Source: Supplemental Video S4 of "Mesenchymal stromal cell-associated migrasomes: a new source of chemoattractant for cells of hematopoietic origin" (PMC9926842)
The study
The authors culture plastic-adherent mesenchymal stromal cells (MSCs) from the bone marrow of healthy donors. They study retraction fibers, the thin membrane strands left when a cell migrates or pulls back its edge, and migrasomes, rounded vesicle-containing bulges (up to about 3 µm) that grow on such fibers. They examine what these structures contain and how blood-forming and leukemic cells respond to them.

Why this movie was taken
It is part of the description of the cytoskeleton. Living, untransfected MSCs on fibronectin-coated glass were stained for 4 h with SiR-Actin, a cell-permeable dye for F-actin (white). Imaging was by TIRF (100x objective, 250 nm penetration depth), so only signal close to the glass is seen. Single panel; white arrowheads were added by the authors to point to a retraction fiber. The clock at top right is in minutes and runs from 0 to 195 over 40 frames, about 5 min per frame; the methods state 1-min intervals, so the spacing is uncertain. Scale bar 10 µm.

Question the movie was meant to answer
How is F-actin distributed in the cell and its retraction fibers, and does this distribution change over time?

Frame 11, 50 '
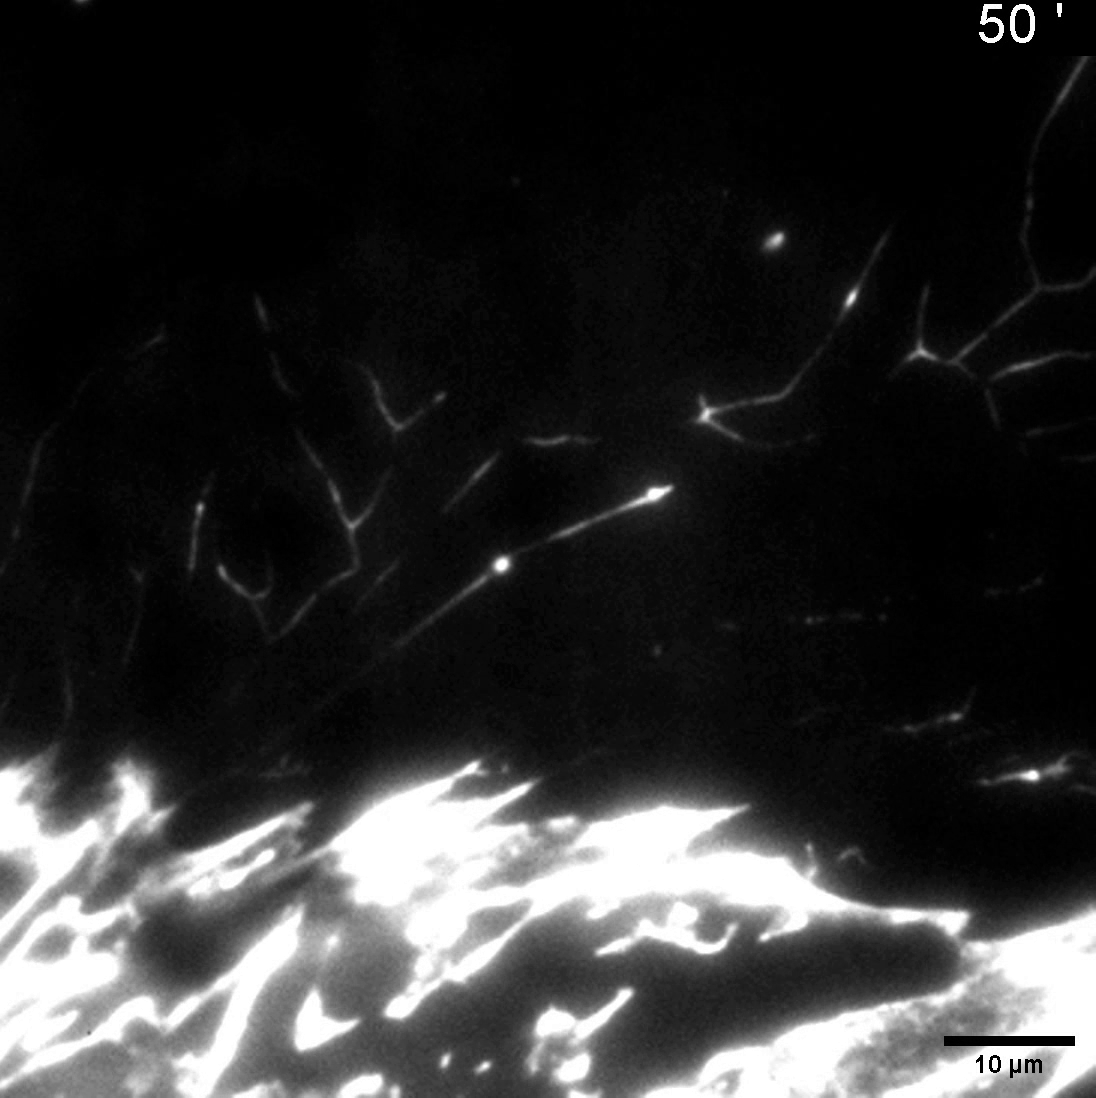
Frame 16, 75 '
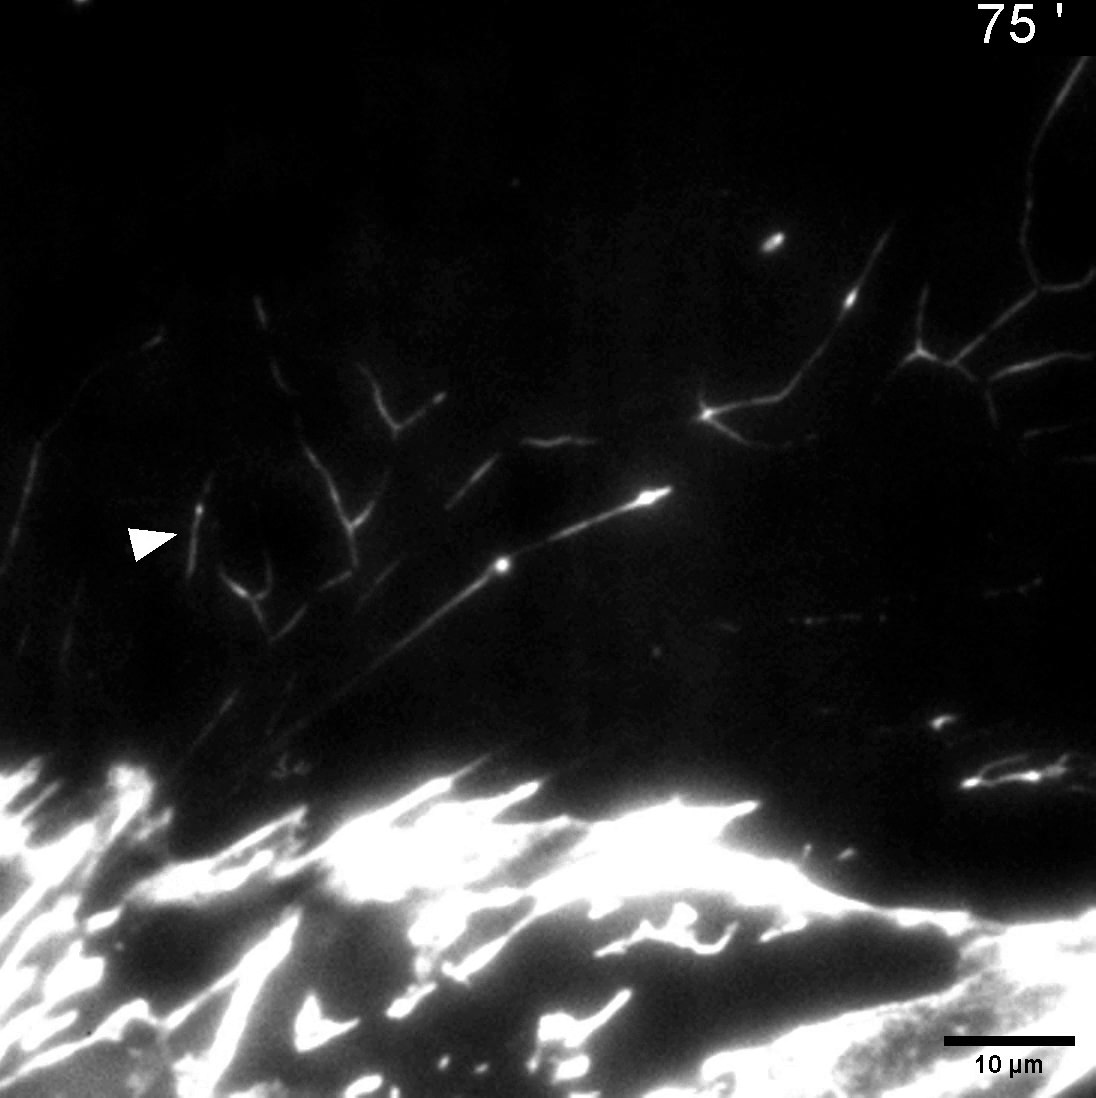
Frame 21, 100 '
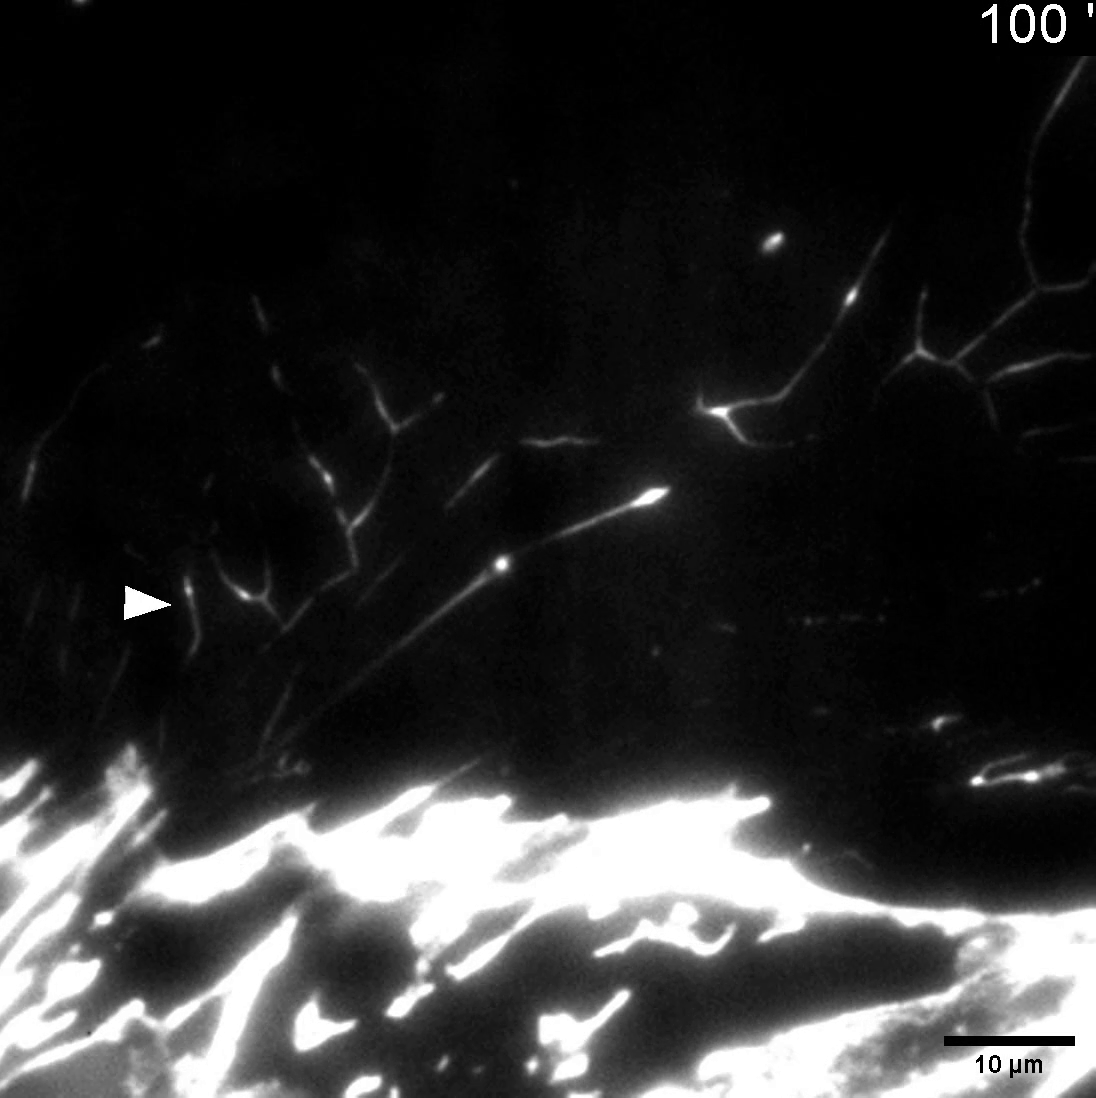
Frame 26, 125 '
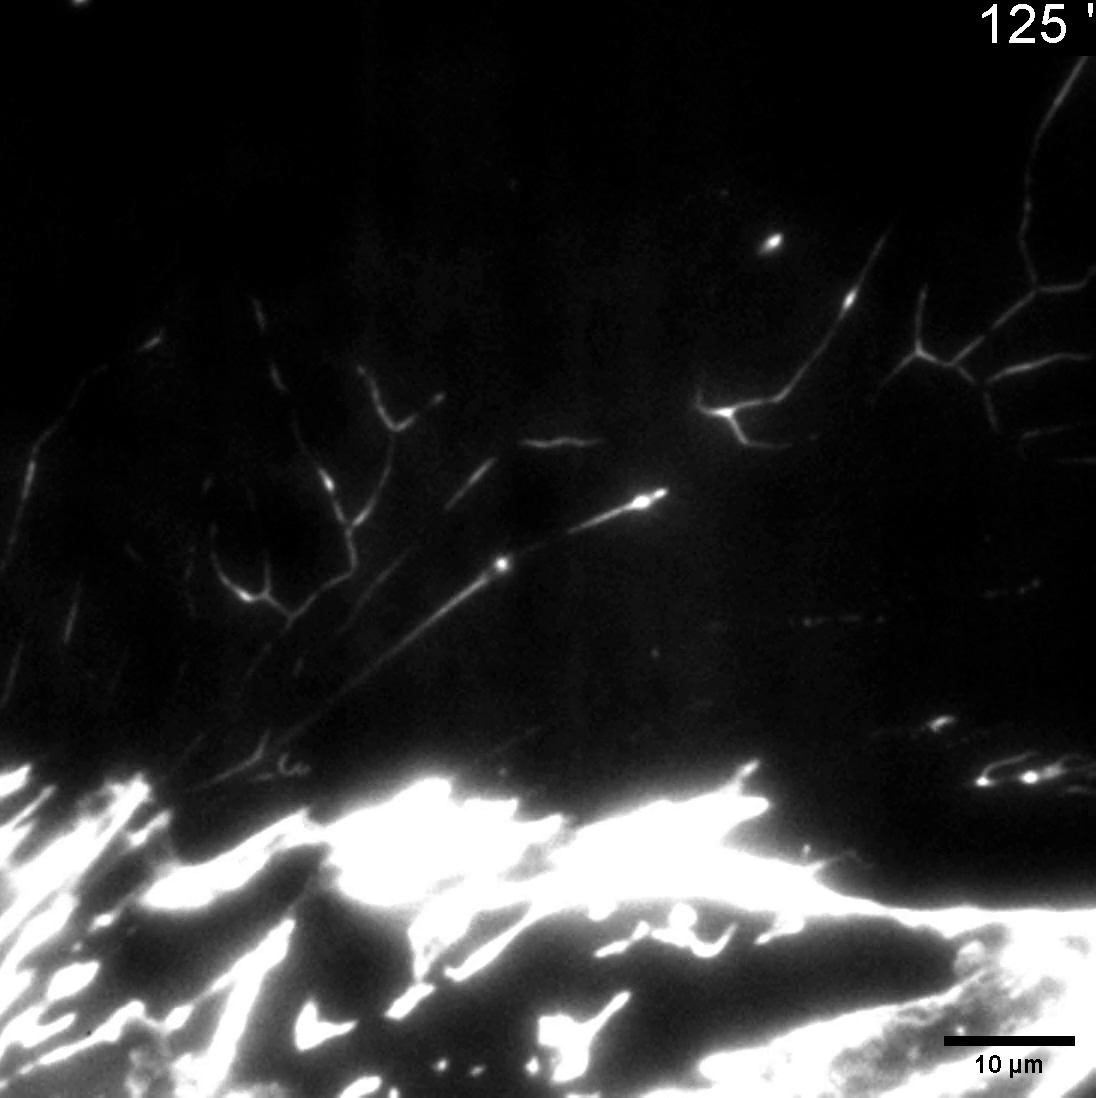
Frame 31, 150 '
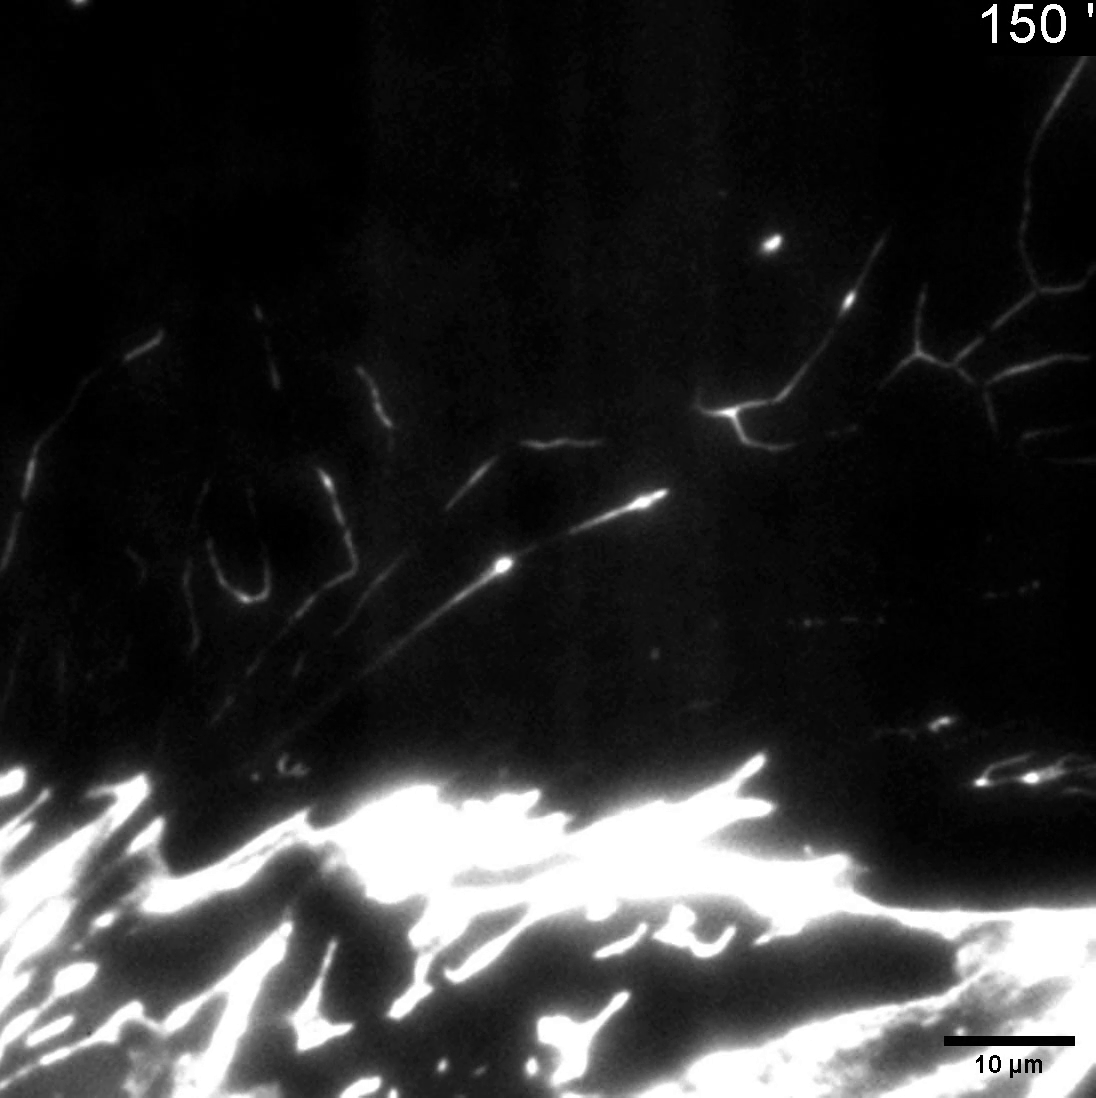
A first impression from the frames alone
An F-actin rod waits, then travels cellward as a unit around a bend. The frames show a segment of roughly 7 µm with a bead holding still until about 85 min. It then moves in with its length and bead broadly kept, changing tilt and kinking as it follows the track, at about 4-5 µm per 5-min clock step near the margin. Passive elastic recoil should be fastest at release and then slow, but this segment moves fastest late. Inference: a cross-linked bundle is released from an anchor and pulled by myosin or by coupling to retrograde flow, and the pull grows near the cell. The authors evidently noticed the movement; the wait, the late speed and the kept shape are the unexplained parts.

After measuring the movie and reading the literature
Actin rods slide home along a reused path
In one filmed stromal cell, three short rods of actin in turn broke free in a thin strand outside the cell and slid back along the same bent path; the source paper already shows this movement, and its speed is probably close to that of ordinary rearward actin flow.

The cause cannot be tested here: no membrane dye, no myosin or cofilin inhibition, no second actin probe, and an uncertain clock. What follows is from one cell in one movie.

When a stromal cell pulls back its edge it leaves thin strands on the glass with uneven pieces of F-actin inside. The first reader picked one piece that waits and then runs to the cell. That is real. Its bead shifts only 0.3 µm over frames 7-18, then advances 1.9, 3.3, 1.1, 3.9, 5.3 and at least 3.4 µm per frame until it meets the margin. The rod stays about 6 µm long, keeps its bead at the trailing end, and bends only where the path bends. The run is stop-and-go.

It is one of three. An earlier rod (frames 7-9) and a later one (leaving in frames 34-37) take the same bent route, within 0.4 µm. Two of the three go faster near the cell; the third slows slightly, so a pull that grows toward the cell is not established. On this and two neighbouring tracks 32 of 37 automatic steps are cellward; two stationary fibres give none. I viewed the five outward calls: they look like one rod leaving while another appears farther out, two of them faintly. Reuse of the path argues that actin slides along something that stays, presumably the membrane tube, which was not imaged.

Speed depends on the clock: 5 min per frame on the video, 1 in Methods, about 2 from the positions in Fig. 3E. At 2 min most travelling steps of the second and third rods are 1.5-2.6 µm/min, close to reported retrograde actin flow with maxima at 1.7 and 3.2 µm/min and 1.9 µm/min in filopodia. The first rod's last step, about 4.5 µm/min, is above that. Release followed by ordinary rearward flow or pull is my best reading; the motor is unknown. Axon tethers show myosin II-independent detach-and-retract cycles, but fastest near the tip. The dye is jasplakinolide-derived and may stabilise rods.

The source paper already reports the movement as actin transport, and Fig. 3E marks this rod in white and the earlier one in yellow. I found no speed, wait, third rod or path reuse there. What may be new is small: repeated rounds on one path, with the third rod growing before it left. A membrane dye, LifeAct, a verified interval and myosin II or cofilin inhibition would decide.

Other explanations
1. Whole membrane strand shortens and carries its actin. For: no membrane channel. Against: 3 rods reuse one bent path; a distal remnant persists. 10%.
2. Passive elastic recoil. For: sudden release after a wait; frames minutes apart would miss a fast recoil; rod C's steps fall slightly (4.7, 3.7 µm). Against: A and B are not fastest at release, and B keeps its length. 10%.
3. Depolymerisation and regrowth that mimics motion. For: rod C grows in place before leaving; 5 outward step calls are hand-overs between rods, showing that appearance and loss occur. Against: B's profile with bead keeps r 0.91-0.97. 5% for rod B.
4. Myosin II-independent, cofilin-linked contraction and detachment, as in axon tethers (PMC13578904). For: growth-retraction cycles, detached actin retracting as filaments. Against: there fastest near the tip, here A and B are faster near the cell. 15-20% as source of pull (overlaps the main reading).
5. Drift, splicing or arrowheads. Against: drift <1 px per frame, stationary fibres give 0 steps, rods A and C move without arrowheads. <2%.
6. Dye effect: SiR-actin is jasplakinolide-derived and may make rods unusually stable; not excluded, no other live probe in the paper's movies.

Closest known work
PMC9926842 (opened): the source; same rod shown as actin transport, not quantified in what I read.
PMC2518865 (opened, passages; nearest for direction and speed): actin retrograde flow and EGFP-actin speckles in filopodia/retraction fibres, maxima 1.7 and 3.2 µm/min; virus carriage blocked by blebbistatin. Differs: no separate rods that wait.
PMC13578904 (opened, passages; nearest for detach-and-retract cycles): actin in axon tethers grows, detaches and retracts as filaments, buckling, myosin II-independent. Differs: pulled neuronal tethers, fastest near the tip.
PMC6689027 (opened, passages): filopodial core under myosin IIA pull; F-actin-free tether after detachment; patches move 31 nm/s. Differs: no rod in a retraction fibre.
PMC8960877 (opened, passages): retrograde flow, twist and buckling of a continuous filopodial shaft.
PMC7693753 (opened, passages): SiR-actin in filopodia and nanotubes; no such rod found.
PMC2910478 (not opened, abstract only).
Left as new: only that 3 rods in turn used one path in an MSC retraction fibre, with a segment growing before it leaves.

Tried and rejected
Drift and arrowhead masking checked; neither explains the motion. Smooth acceleration rejected: 1.1 µm in frame 20-21. 'Fastest late' as a rule rejected: 2 of 3 rods; C slows slightly and a left-track rod goes 2.2, 2.4, 2.9, 1.7 µm per frame. Tight path match of 0.3 µm corrected to 0.4 µm. Retrograde/anterograde correlation is only 1.9 on the right track, against 1.2 and 0.9 on stationary fibres, so it is a weak measure there. 5 of 37 steps outward; viewed, hand-overs between rods, the 2 on the right faint. 'Mid' track discarded for arrowhead contamination. Rod A at strict thresholds was mostly undetected; background subtraction was needed. S1 and S2 cannot show actin.

